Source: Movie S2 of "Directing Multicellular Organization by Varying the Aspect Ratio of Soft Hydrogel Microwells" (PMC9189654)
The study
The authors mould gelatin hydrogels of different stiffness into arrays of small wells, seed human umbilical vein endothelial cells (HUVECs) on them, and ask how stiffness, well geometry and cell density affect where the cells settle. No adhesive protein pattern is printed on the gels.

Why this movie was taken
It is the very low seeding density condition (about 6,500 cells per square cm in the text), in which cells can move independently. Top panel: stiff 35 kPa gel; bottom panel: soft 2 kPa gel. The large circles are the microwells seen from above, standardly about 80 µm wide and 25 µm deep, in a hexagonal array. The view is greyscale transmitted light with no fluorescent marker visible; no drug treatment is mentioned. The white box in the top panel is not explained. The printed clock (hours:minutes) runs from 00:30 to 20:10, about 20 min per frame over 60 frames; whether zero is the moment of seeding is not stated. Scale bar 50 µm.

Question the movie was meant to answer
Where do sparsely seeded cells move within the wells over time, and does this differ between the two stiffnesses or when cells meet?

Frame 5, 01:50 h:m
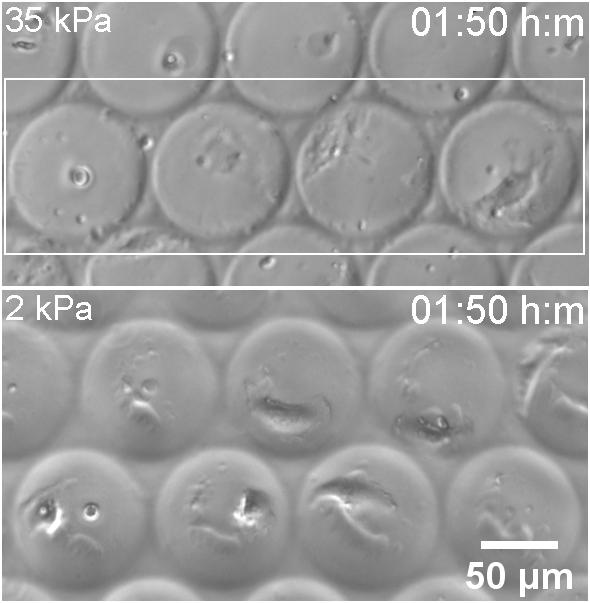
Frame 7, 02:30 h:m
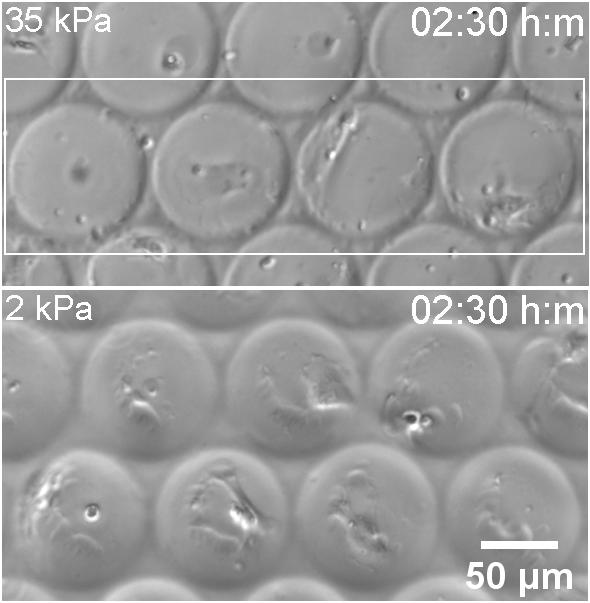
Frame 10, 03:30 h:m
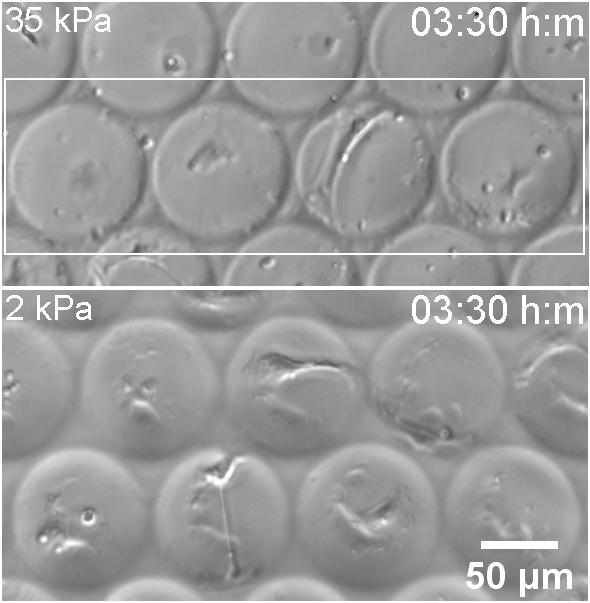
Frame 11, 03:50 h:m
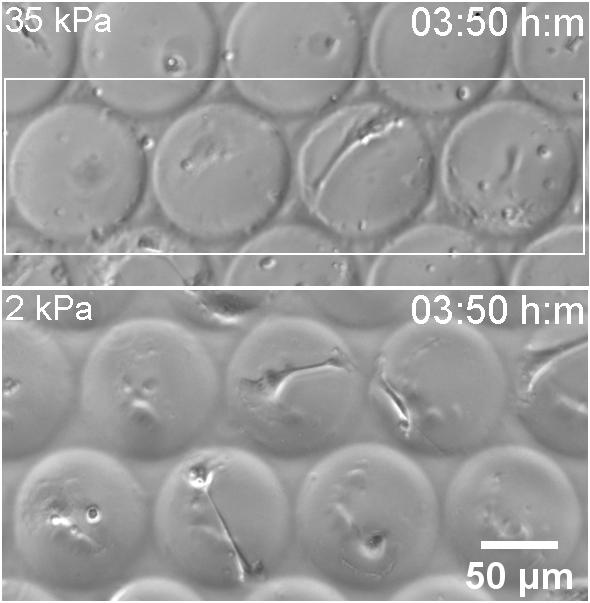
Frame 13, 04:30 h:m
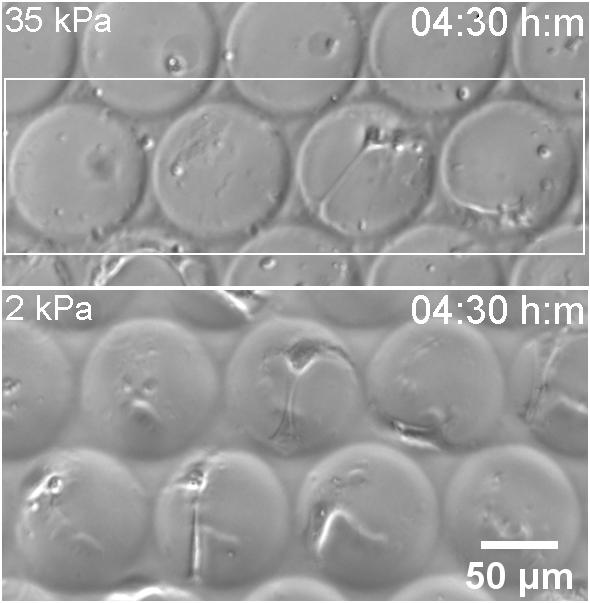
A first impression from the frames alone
A curved floor line seems to form during the movie in a well that was smoother at first. Seen: in the early close-ups this floor shows the cell and at most faint, short marks, and at 04:50-05:10 it looks nearly smooth. A faint line is visible around 07:10-08:10. It is longer and clearer from 10:30-12:10, then stays unchanged after the cell leaves. The empty upper-left well keeps the same marks throughout. This weakens the summary's view that all creases come from moulding. Inference: repeated traction may leave a plastic crease in 2 kPa gelatin, the cell may deposit matrix or leave a retraction residue, or a swelling crease may become visible with time. Lines in neighbouring wells run in a similar direction, which favours a systematic gel crease that deepens. The overlying cell and slight focus change could also have hidden it early.

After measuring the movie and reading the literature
The gel line was there early, under a cell
A curved line on the floor of one soft gel well seems to appear over the movie, but it is already there at nearly full contrast about two hours in, as soon as the cell covering it moves away, and wells whose floors carry no cell have similar marks from the first frame.

What cannot be tested comes first. A cell covers the spot in frames 1-5, and there is no focus stack, pre-seeding image or matrix stain. Whether the line existed at frame 1 is therefore open, and its cause is inferred.

What is seen, in one well of one: a kinked floor line about 36 µm long, crisp late in the movie and unchanged after the cell leaves. The first reader thought it formed between roughly 07:10 and 12:10. It did not. As soon as the cell shifts, the line is there. Against its late appearance the lower limb has amplitude 0.92 at 02:30 and 1.01-1.04 at frames 8-9, and stays near 1.0. The left limb starts at 0.83 at 02:10 and rises by up to a fifth. The measure works: lines added at half strength read as 0.46 and 0.43, and bare floor reads a median of 0.03-0.06, although single bare-floor patches near the cell in frames 7-10 reached 0.7 with poor match.

What does change is crispness. The late image must be blurred by about 2.25 px to match frames 7-10 and by 0.25-0.5 px from frame 34. I first read this as a focus change shared by both cell-free wells. A fairer two-way test supports that in one of two: the lower-right well is blurrier early, while pits in the upper-left well look crisper early. In the test well the two directions nearly tie. Other focus indices were flat, weak or noisy. Focus change and a slow change of gel shape both remain possible, and neither needs a cell.

The main evidence against a cell-made line is that 2 of 2 wells without a cell on the floor carry marks at frame 1. In Movie 1 one line of one timed is uncovered rather than grown, at near full amplitude by frames 5-6. For the other side, one initially empty Movie 1 well has no line, and the soft gel's storage modulus falls above about 10% strain, so an early traction crease before 02:10 keeps about 10%.

The paper does not report the lines; it describes floors without irregularity, and its figure for this experiment plots cell tracks only. Creases nucleating at defects in soft gels are known. What remains is an unreported gel blemish. A focus stack before seeding would decide its origin.

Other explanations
All share the early presence.
1. Slow gel-wide change of shape (swelling or relaxation narrowing a fold), without cells. About 25%, inside the 80% above; focus and occlusion alone the other 55%. For: marks change form in 2 of 2 cell-free wells, in different ways (checks picture, 29, 30). Against: gels were stored in PBS at 37 °C first. Separating it from focus needs a stack.
2. Crease made by cell traction before 02:10 (first spreading): about 12%. For: frames 1-5 hidden; a cell was there; one initially empty Movie 1 well has no line; the soft gel's G' drops above roughly 10% strain in Figure S3B, so yielding at large strain is possible although the caption says properties do not change under strain. Against: equal or stronger marks in 2 of 2 wells with no cell.
3. Crease made or deepened by traction after 02:10: about 3%. For: left limb rises up to 20%. Against: lower limb flat; amplitude 0.99 at frame 51 after a cell crosses at 47-50.
4. Matrix or retraction residue: about 3%. Against: same cell-free marks. No stain.
5. Registration, brightness or encoding as whole cause: about 2%. Mean grey 154.6-156.1, drift 1-2 px.

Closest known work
PMC10336752 (opened) is nearest: creases form in compressed or swelling soft gels, nucleate at surface defects, are hysteretic and can leave scars. Same: a sharp fold-like line in soft material. Differs: theory, no cells, no gelatin wells. Nothing is left as new beyond an unreported gel blemish in these movies.
PMC9189654 (opened, source): same wells, floors described as smooth.
PMC10721650 (opened): endothelial cells permanently remodel plastic collagen-hyaluronic acid gels in 3D; not a line on moulded gelatin.
PMC6403687 (opening of abstract only): wrinkles and creases in bilayer hydrogels; no cells.
PMC6175826 (opening of abstract only): gel plasticity and cancer cell migration; no creases on wells.

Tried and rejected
Contrast growth over time: rejected for the lower limb, at most 20% in the left limb (injection and bare-floor controls). My first claim that 2 of 2 cell-free wells sharpen in parallel: withdrawn, because the symmetric blur test supports it in 1 of 2 and the upper-left well leans the other way. Pit polarity as focus index: noisy, inconclusive. High/low-frequency ratio: did not support defocus. Timing in the lower-middle well: only a few clear frames. Frames 1-5: unusable (amplitudes -0.6 to 1.9 come from the cell). Drift and brightness: too small. First registration script failed.

